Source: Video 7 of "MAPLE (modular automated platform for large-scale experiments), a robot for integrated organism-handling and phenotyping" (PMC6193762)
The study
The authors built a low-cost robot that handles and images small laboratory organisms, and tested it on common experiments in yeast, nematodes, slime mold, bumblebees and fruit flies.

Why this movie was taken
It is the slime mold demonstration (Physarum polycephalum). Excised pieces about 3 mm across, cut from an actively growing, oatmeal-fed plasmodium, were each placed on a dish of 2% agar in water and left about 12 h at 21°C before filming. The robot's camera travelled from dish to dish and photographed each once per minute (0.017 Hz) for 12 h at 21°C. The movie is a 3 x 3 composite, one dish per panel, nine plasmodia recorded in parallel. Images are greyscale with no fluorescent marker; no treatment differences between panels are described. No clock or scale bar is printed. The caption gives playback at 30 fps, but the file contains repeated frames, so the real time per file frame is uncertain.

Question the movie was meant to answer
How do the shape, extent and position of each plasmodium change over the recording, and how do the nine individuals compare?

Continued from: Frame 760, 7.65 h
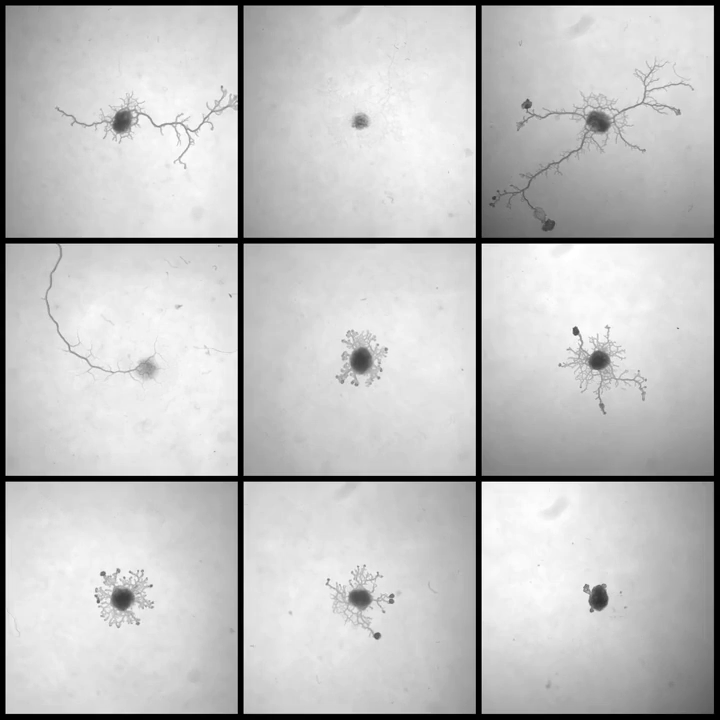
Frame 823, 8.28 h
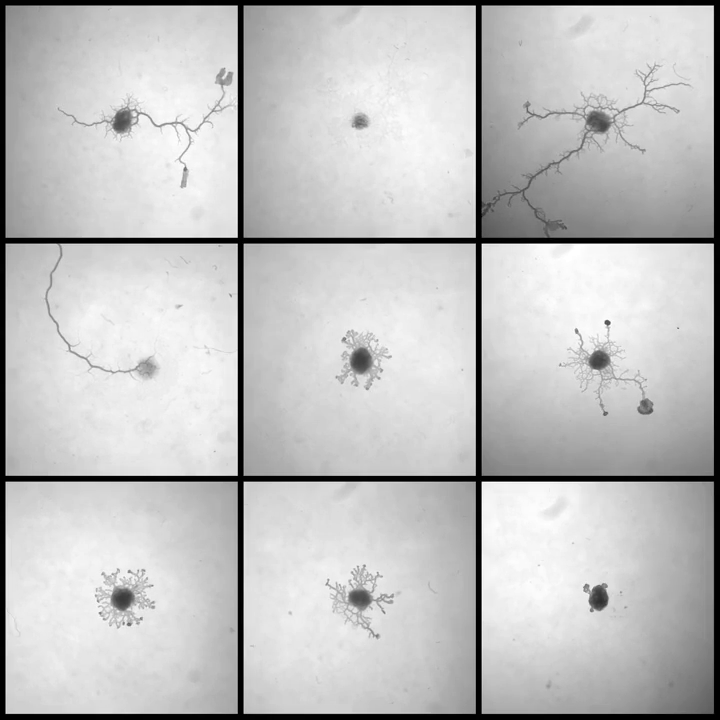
The middle-right plasmodium repeats the store-and-release sequence seen at top right: its upper-left balloon shrinks until about 8.07 h while the veins thicken, then a dense bud appears within minutes on the right-hand stalked branch and a smaller one at the upper tip. The veins thin as the larger bud spreads into paler lobes. The upper-left lead is therefore lost, and the network probably serves as a temporary reservoir whose contraction drives endoplasm wherever the cortex yields.

At top left, both forks of the right arm bud together by 7.76 h, as shared trunk pressure would predict. The upper bud flattens into lobes and the lower becomes a narrow strip, so fronts on one vein can coexist.

The top-right cell favours its lower arm: the fronts reach the field edge and the trunk thickens as the left arm's bud drains. Bottom centre's filled tips also drain, while the central piece and bottom left shift dense tips among fronds. Middle left holds its trunk; top centre and bottom right barely change.

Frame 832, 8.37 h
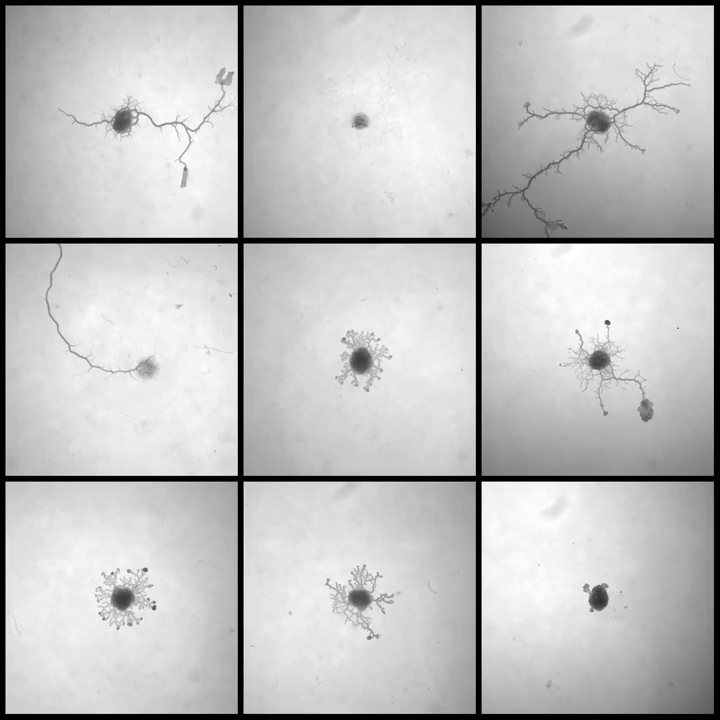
The middle-right plasmodium is still advancing its leading front on the right-hand stalked branch, now by directed spreading. Over about five minutes the broad front lengthens away from its vein and narrows, and its margin becomes scalloped as new lobes push out at the far end and sides. Its centre pales, so much of the advance is probably cytoplasm already in the front flowing from the middle into a yielding margin, with the vein topping it up. The rival upper tip stays round and dense without enlarging, so its cortex has probably not yielded as far despite the shared network.

The bottom-left cell shifts its lead within minutes: dense buds swell on its upper-right and right-hand fronds while the dark lower tip fades. Because the fronds connect through the core, this is probably transfer, though separate local yielding is possible. Bottom centre's drained lower branch regains a small dense bud beside its tip, another sign that emptied routes stay usable. The other six hold their form.

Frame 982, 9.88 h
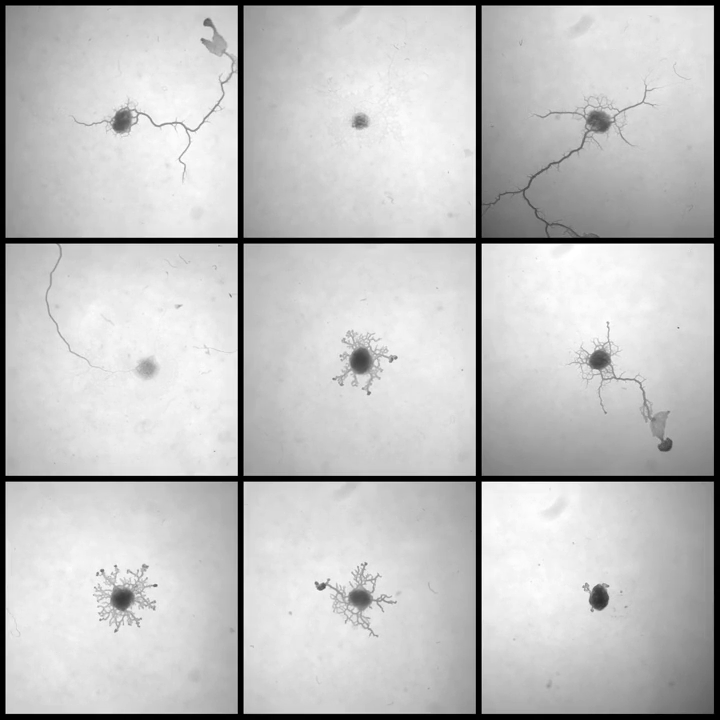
The three networked plasmodia that still have active fronts are each committing to one route, and their leading fronts advance in pulses. At middle right, the front stalls and pales until about 8.9 h while the trunk behind it thickens. A dense bud then breaks from its far margin by 9.13 h as the trunk thins and the rival upper tip drains; it flattens into a fan, and the trunk refills by about 9.65 h before another bud appears by 9.88 h. The trunk therefore probably stores endoplasm between yields. Top left's upper fork repeats this bud-and-spread cycle while its lower fork empties to bare vein, so their earlier coexistence was temporary. Top right loses twigs and tips from its other arms; its lower trunk thins and refills about hourly, so it is probably feeding its mostly unseen front in pulses too.

Middle left's trunk thins and fades from the core outward, as top centre's did, supporting rearward draining as a shared way of leaving.

Bottom centre's lead rotates from right to upper to upper-left tip, and the central piece's from lower fronds to the right, so neither has settled on a direction. Bottom left only reshuffles its tips. Bottom right's left bud pales into a lacy remnant, losing about a third of its density, while its upper-right bud extends slightly.

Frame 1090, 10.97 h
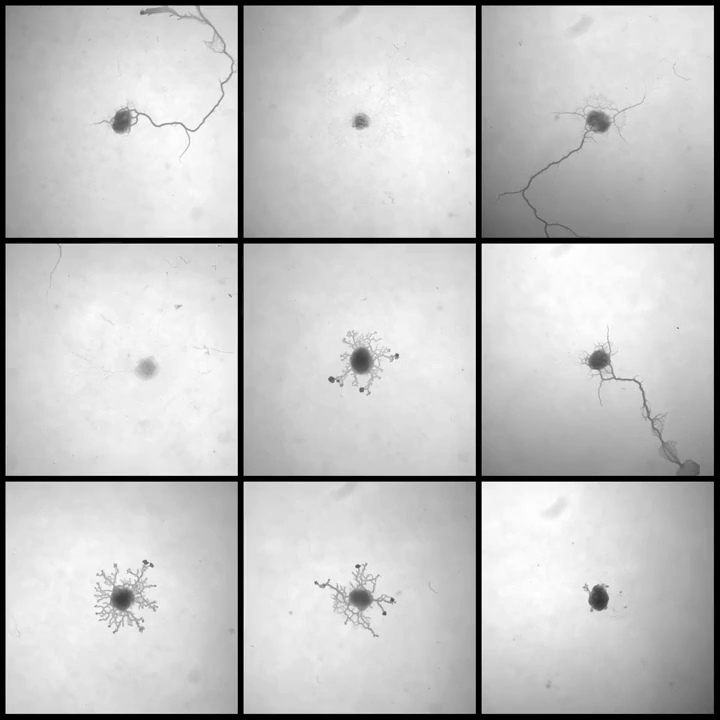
The middle-right plasmodium's leading front is advancing in repeated pulses. The 9.88 h bud spreads by 10.07 h, then narrows and pales. Another dense bud breaks from its far margin by 10.61 h and flattens in turn. With the earlier buds at this front, successive yields begin about 57, 44 and 43 minutes apart, far slower than the contraction cycle known from other work. The trunk thickens before each yield and thins as the bud fills, so slow refilling of the veins, perhaps with cortical re-stiffening, probably sets the pace. Behind the front, old fans resolve into veins while side branches thin and shorten, probably giving up cytoplasm to the trunk.

Top left does the same, its front turning along the field edge as its left vein and lower fork shorten. Top right retracts one exiting branch and its trunk thins, so rearward draining may be starting there too.

Middle left has almost left: its trunk empties outward to a faint remnant.

The uncommitted cells still rotate leads: the central piece swells three separate buds late, bottom left switches from lower-right to upper-right, and bottom centre from upper-left to right and upper tips. Bottom right's old left bud keeps emptying while a small new bulge appears on the opposite, lower margin of its core.

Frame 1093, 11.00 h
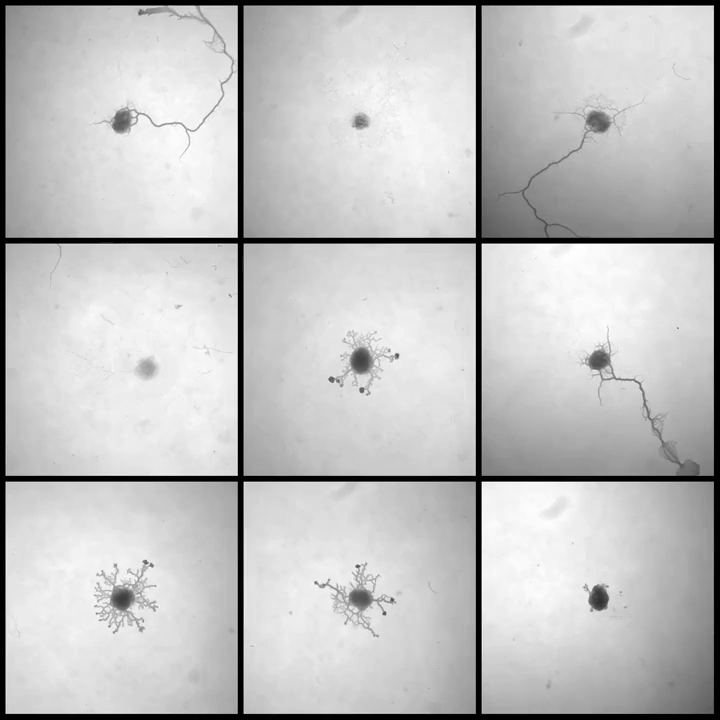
The plasmodia keep nearly the same distribution of cytoplasm over these roughly two minutes. The only hint of movement is at top left, where the dense tip of the leading front creeps very slightly farther along the field edge. That fits continued slow filling through the intact vein, but the shift is close to the limit of what can be resolved.

Middle right's front stays broad and evenly grey, with no new bud at its margin. It is probably in the quiet part of its cycle: the last yield came by 10.61 h, so a spacing of about 45 minutes would put the next near 11.3 to 11.4 h, which tests whether the pulse is really regular.

Top right's trunk neither thins nor detaches, so rearward draining there remains only a possibility. The dense buds on the central, bottom-left and bottom-centre cells keep their contents, leaving their leads provisional, and the other three cells show no clear change.

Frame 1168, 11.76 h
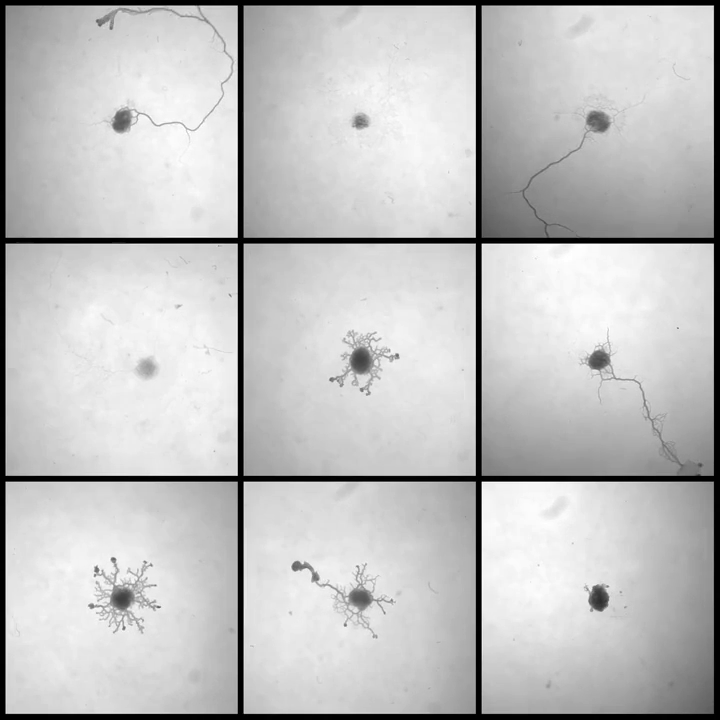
The bottom-centre plasmodium is finally breaking its symmetry. Its upper-left tip swells into a dense bud by 11.51 h, then yields again at its far side, and by 11.76 h a thick, curved lobe extends well beyond the old frond. The right and upper tips drain meanwhile, so the shared network is probably feeding one front. Given earlier reversals, the commitment is provisional.

Middle right fails the clean test of a 45-minute pulse: no new bud is clear at 11.3 to 11.4 h. Instead its trunk stays full until about 11.6 h, then loses nearly half its density within some ten minutes as its visible fan empties and a small dense outer tip appears. That looks like a late release, probably into a front mostly beyond the field edge, so the rhythm is looser than I suggested.

Top left's front buds and forks as its side veins fade. Top right's trunk thins and its twigs pale, strengthening the case for rearward draining, but it stays attached. Middle left's last trunk remnant fades to a trace, leaving its core behind.

Bottom left switches by 11.25 h from its upper-right frond to several others, mainly left and upper ones; the central piece's buds shrink. Bottom right's old left bud is reduced to bare twigs, while the right margin of its core becomes knobbed, perhaps the start of new buds.

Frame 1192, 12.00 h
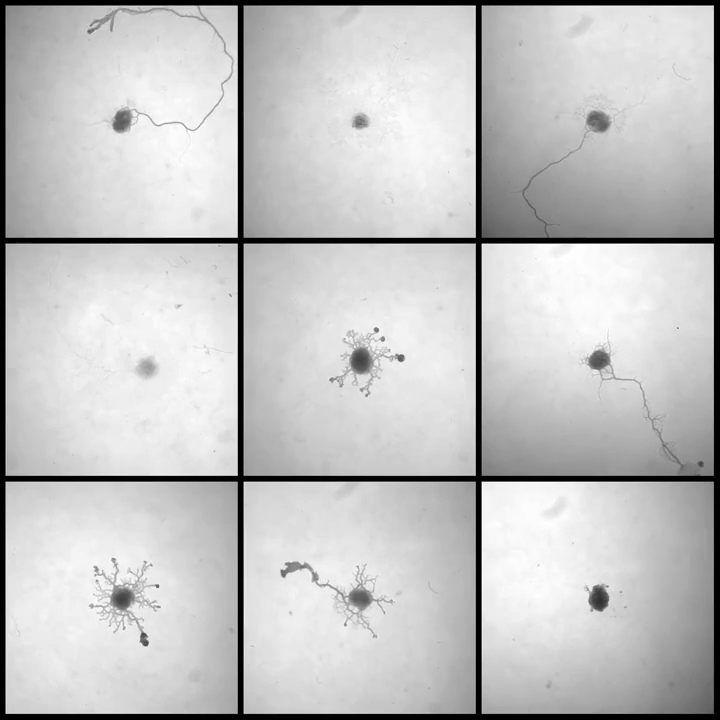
The bottom-left plasmodium is breaking its radial symmetry much as bottom centre did. A dense bud bursts from a lower-right frond by 11.88 h and has yielded again beyond the rim by 12.00 h. Its supply vein thickens while the left and upper tips fade, so endoplasm has probably been redirected through the core. The central piece swells buds at its right and upper-right tips from about 11.92 h as its lower tips shrink, still without a settled direction.

Bottom centre's thick lobe flattens, pales and pushes its margin farther out, the spreading phase after a yield. Top left's leading tip advances as its neighbouring fork thins. Middle right's old fan pales behind a dense outer bud and its trunk stays thin, so the cytoplasm released earlier has not flowed back. Top right's trunk thins and its side branch at the field edge disappears, but it remains attached.

Top centre and middle left have only their cores left, unchanged. Bottom right keeps its knobbed rim without advancing. The recording ends with the nine still out of step: two have left their cores, three have one long trunk, two have a provisional lead, and the central piece and bottom right remain uncommitted, bottom right scarcely having begun.

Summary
Each *Physarum* plasmodium is one giant cell that shares its cytoplasm through contractile veins. In other work, rhythmic actomyosin contraction pumps endoplasm toward margins where the cortex is softer (PMC6478327). Here, dense buds burst out, flatten into fans and resolve into veins. Without food, advance is probably mostly redistribution: other tips often drain as one grows, and the cores of the advancing cells pale steadily.

The cells pass through a similar sequence at different times: radial lobes, competing fronds, one trunk, then departure. Top centre, already networked at 0 h, was down to one main trunk by 4.96 h; that trunk detached from the core by about 6.1 h and had left view by about 7.3 h. Middle left followed, leaving only a core and faint traces by 12 h. Top left, top right and middle right rotated leads for hours before keeping one long trunk each; those of top right and middle right were thinning at the end. Bottom centre and bottom left gained provisional leads only after about 11.4 h. The central piece, with only a slight bulge until about 2.5 h, was still switching tips at the end, and bottom right only made and emptied small buds.

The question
The movie answers this partly. Shape and extent are clear: cells move from compact or lobed forms (0 h) to branched, then polarised ones (4.96, 8.37 h). By 12 h, two have left their cores, three have one long trunk, two have a provisional lead, and two remain uncommitted. The individuals therefore differ strongly in timing and direction but share much of their sequence. Position is less certain, because leading fronts leave the field, so final extent and distance cannot be measured for the fastest cells. Without a scale bar, a secure clock or described treatments, speeds are approximate, and the cause of the differences stays unknown.

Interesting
1. Departing cells empty their cores. Top centre's lost about a third of its darkness before the trunk detached and then stayed constant to 12 h; middle left's lost about 60%, and top right's halved, while bottom right's hardly changed. What stays may be residue and slime or a stranded living fragment; I lean toward residue. Viability and nuclear staining, or refeeding the core, would tell.

2. Veins seem to store cytoplasm, then release it. At top right (7.25–7.62 h) and repeatedly at middle right (8.1, 9.05, 9.8 and 10.5 h), the trunk thickens as the front pales, then thins as a bud bursts out. Gaps of 43 to 57 minutes, then over an hour, make this a loose rhythm, far slower than the 1–2 minute contractions of other work (PMC10234634). I am confident of the sequence, less so of contraction as its cause. Faster imaging of vein diameter and flow, with local actomyosin inhibition, would test it.

3. Drained branches can refill, as top left's left vein did around 5.35 h, yet later they fade for good. On plain agar, other plasmodia also alternate expansion and refinement and do not measurably avoid ground they have covered (PMC6817824). Retained veins might keep rejected routes available until they close. Refilling is clear, but its function is a guess. Offering food beside branches at known times after draining would show how long they stay recoverable.

